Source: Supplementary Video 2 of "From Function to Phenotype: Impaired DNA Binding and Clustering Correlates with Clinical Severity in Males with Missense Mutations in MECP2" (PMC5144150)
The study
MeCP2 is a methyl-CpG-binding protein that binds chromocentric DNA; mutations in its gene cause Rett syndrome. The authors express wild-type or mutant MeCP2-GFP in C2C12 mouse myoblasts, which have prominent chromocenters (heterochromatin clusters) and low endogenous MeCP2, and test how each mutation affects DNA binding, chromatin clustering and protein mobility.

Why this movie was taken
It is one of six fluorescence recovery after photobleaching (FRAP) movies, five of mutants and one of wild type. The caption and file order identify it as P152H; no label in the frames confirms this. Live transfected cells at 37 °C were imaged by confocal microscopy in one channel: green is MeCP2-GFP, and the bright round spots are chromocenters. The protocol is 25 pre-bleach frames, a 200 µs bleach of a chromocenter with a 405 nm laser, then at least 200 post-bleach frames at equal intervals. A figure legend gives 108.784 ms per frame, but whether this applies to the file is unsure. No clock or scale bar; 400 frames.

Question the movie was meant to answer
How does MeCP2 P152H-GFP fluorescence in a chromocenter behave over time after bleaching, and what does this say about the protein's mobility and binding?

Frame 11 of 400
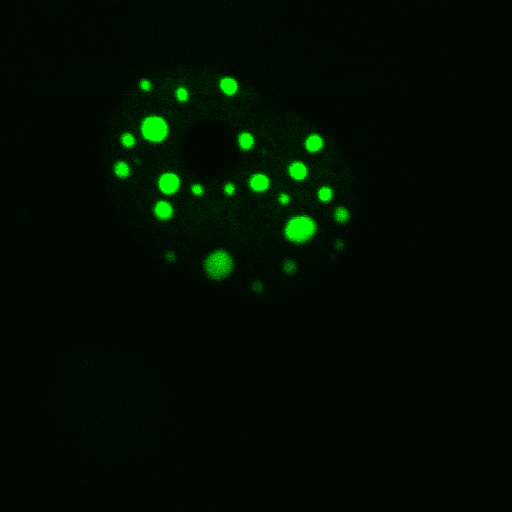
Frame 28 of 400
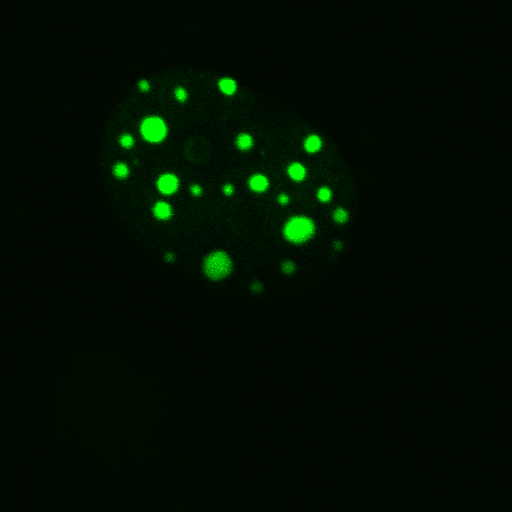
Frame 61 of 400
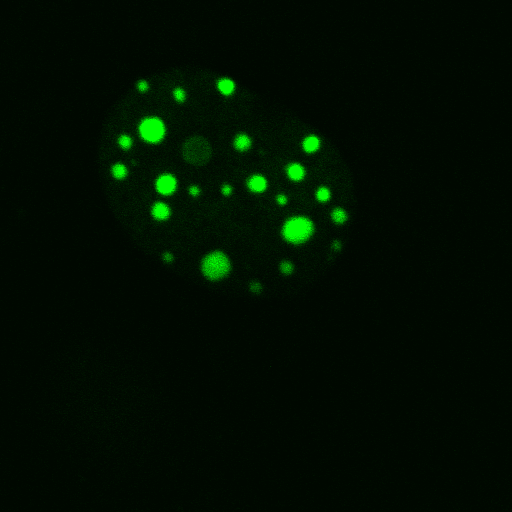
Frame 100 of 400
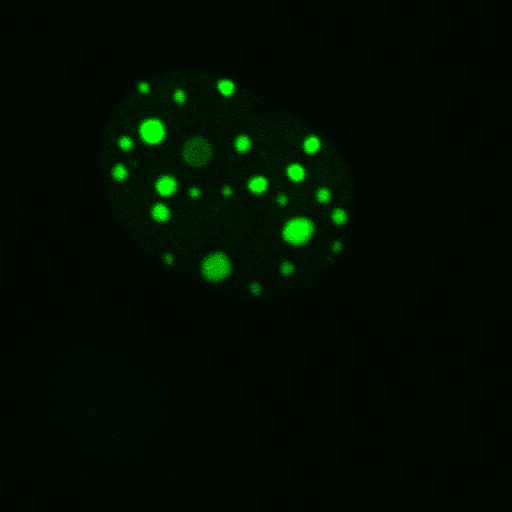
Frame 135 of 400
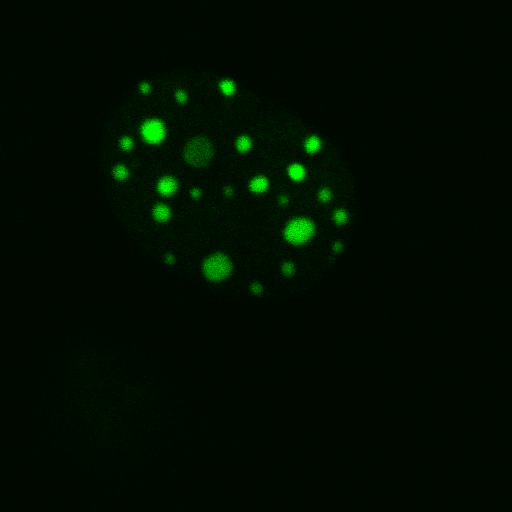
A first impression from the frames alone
The brightened protein spreads across the nucleus, turning the movie into an accidental photoactivation experiment. Seen: near clusters fade and far clusters brighten over the same period, until the unbleached ones are similarly raised by about frame 305. The nucleoplasm evens out much earlier, by about frame 61. Inference: MeCP2-GFP leaves one heterochromatin cluster, crosses the nucleoplasm and binds another, with release from DNA the likely slow step. This measures off-rate in chromocenters that received no bleaching dose, so it tests whether the slow refilling of the bleached one is normal. Focus drift contributes to some of the fading.

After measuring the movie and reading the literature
Bleaching pulse lights up MeCP2, which then redistributes
In two of six movies, the violet pulse meant to erase one DNA cluster also brightened the tagged protein around it, and over the following frames brightened clusters dimmed while unbrightened ones gained, as if the protein were moving between them.

What cannot be tested comes first: there is no fixed-cell control, z-stack, raw unclipped data or pulse-only control, and each construct is one movie of one cell.

The bleaching pulse in this P152H movie did two things. It erased one chromocenter and made MeCP2-GFP in the surrounding part of the nucleus several times brighter. At frame 11 clusters in the dosed part rise to about 4-6 times their earlier signal, while five at the lower edge rise only 1.2-1.7 times; background does not change. The dose is a halo or band around a dark core.

The bright and dim groups then converge. Of 23 unbleached clusters, 17 fall and 6 rise, and their spread shrinks fourfold, or sevenfold in the eight with little or no clipping. A focus shift at about frames 90-150 dims clusters and is probably responsible for much of the fall at that time; total signal is not conserved in this cell. The wild-type movie is the better test: 7 of 20 clusters fall, 13 rise, and the mean stays at 1.85-1.89, though some clusters clip. So 2 of 6 movies support exchange of marked protein between chromocenters. P152A, P152R and T158M brighten little and their spread grows instead; R111G shows no clear brightening.

Why GFP brightened is inferred. Methods give pcDNA3.1/CT-GFP-TOPO and a 405 nm bleach at full power. From established knowledge, that vector's Cycle 3 GFP keeps the wild-type chromophore, which violet light converts to a form better excited at 488 nm. Why four movies with the same stated vector brighten little is unexplained.

Parts of the first reading fail. The nucleoplasm is not even by frame 61: the hole fills quickly, but a top-to-bottom gradient lasts hundreds of frames. Release from DNA cannot be taken as the slow step: no single rate fits the wild-type clusters, and the bleached disc refills rim first. Movement with rebinding, cluster size and release may all matter. Whether the bleached cluster is abnormally slow is open: wild type and late P152H say yes, early P152H says no.

The paper analyses the bleached cluster; the passages read do not mention the brightening, although the wild-type panel of Figure 4A appears to show it. Slow MeCP2 exchange is known from FRAP. What remains new is exchange seen in untouched clusters in two cells, and a caution, untested, that recovery normalised to pre-bleach signal may misstate the mobile fraction when the fluorescent pool has been raised.

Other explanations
1. Focus drift or tilt. For: real dimming at frames 90-150 in P152H, neighbour cell rising. Against: early opposite trends before frame 90, convergence on each cluster's own pre-bleach multiple, and repeat in WT. No z-stack. As main cause 0.07.
2. Reversible dark-state recovery driven by 405 nm. For: a known GFP behaviour. Against: no relaxation in the WT mean over 285 frames (approximate because of clipping), steady pre-bleach signal. 0.1 as the mark; it would still mark protein locally.
3. Gain, laser or display change. Against: flat background, graded jump, distal WT clusters at 1.03-1.08x. 0.01.
4. Photoproduct decay near plus slow 488 nm activation everywhere. Against: far clusters do not rise pre-bleach; approximately flat WT mean. 0.05.
5. Release alone as slow step (first reader): 0.25. Local-nucleoplasm and shared-pool fits disagree and neither wins throughout.
6. Bleached cluster abnormal (damage or immobile fraction): open. Slower than most size-matched far clusters in WT (0.0021 vs about 0.004-0.008), but in P152H as fast or faster early (0.0042 vs 0.0031) and slower only late (0.0014 vs 0.0034).

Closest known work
Nearest opened: PMC11079052 (passages), EGFP-MeCP2 FRAP in mouse cells, T50 about 75-105 s with incomplete recovery. Same: slow chromocenter exchange. Differs: reads the bleached spot, with an unbleached spot only as control. Left as new: gain and loss followed together in untouched chromocenters, in two cells.
PMC4299515 (opened, passages): MECP2 FRAP in mouse pericentric heterochromatin, fitted with diffusion, binding or reaction-diffusion models. No exchange between untouched clusters in passages read.
PMC6957317 (opened, passages): single-molecule MeCP2 in neurons, stable residence about 7 s, constrained diffusion by weak binding; consistent with slow transport.
PMC4169462 (opened, passages): GFP photoswitching distorts FRAP; same class of artefact but reversible dark state.
PMC9510713 (opened, passages): MeCP2 heterochromatin FRAP half-times.
PMC5144150 (source, opened).
PMC7163299 (abstract opening only): mouse chromocenters.
No paper on photoactivated MeCP2 moving between chromocenters, or Cycle 3 GFP activation in FRAP, was found; title and abstract search of open papers only, and the last search was refused.

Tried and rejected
A 2D diffusion simulation from the post-pulse map fitted poorly. Its far region, and the 'y>235' and 'E y>250' regions of checks, far exceed the nuclear row bins of a check and probably include the dim neighbouring cell, so they are not used. Free-plateau fits to far clusters did not constrain the plateau. Late ratio maps show drift crescents and gave no numbers. One-rate fits with local nucleoplasm or shared pool did not separate release from transport, because of blur, clipping and focus; part of that output was cut off. R111G clusters were not tracked.

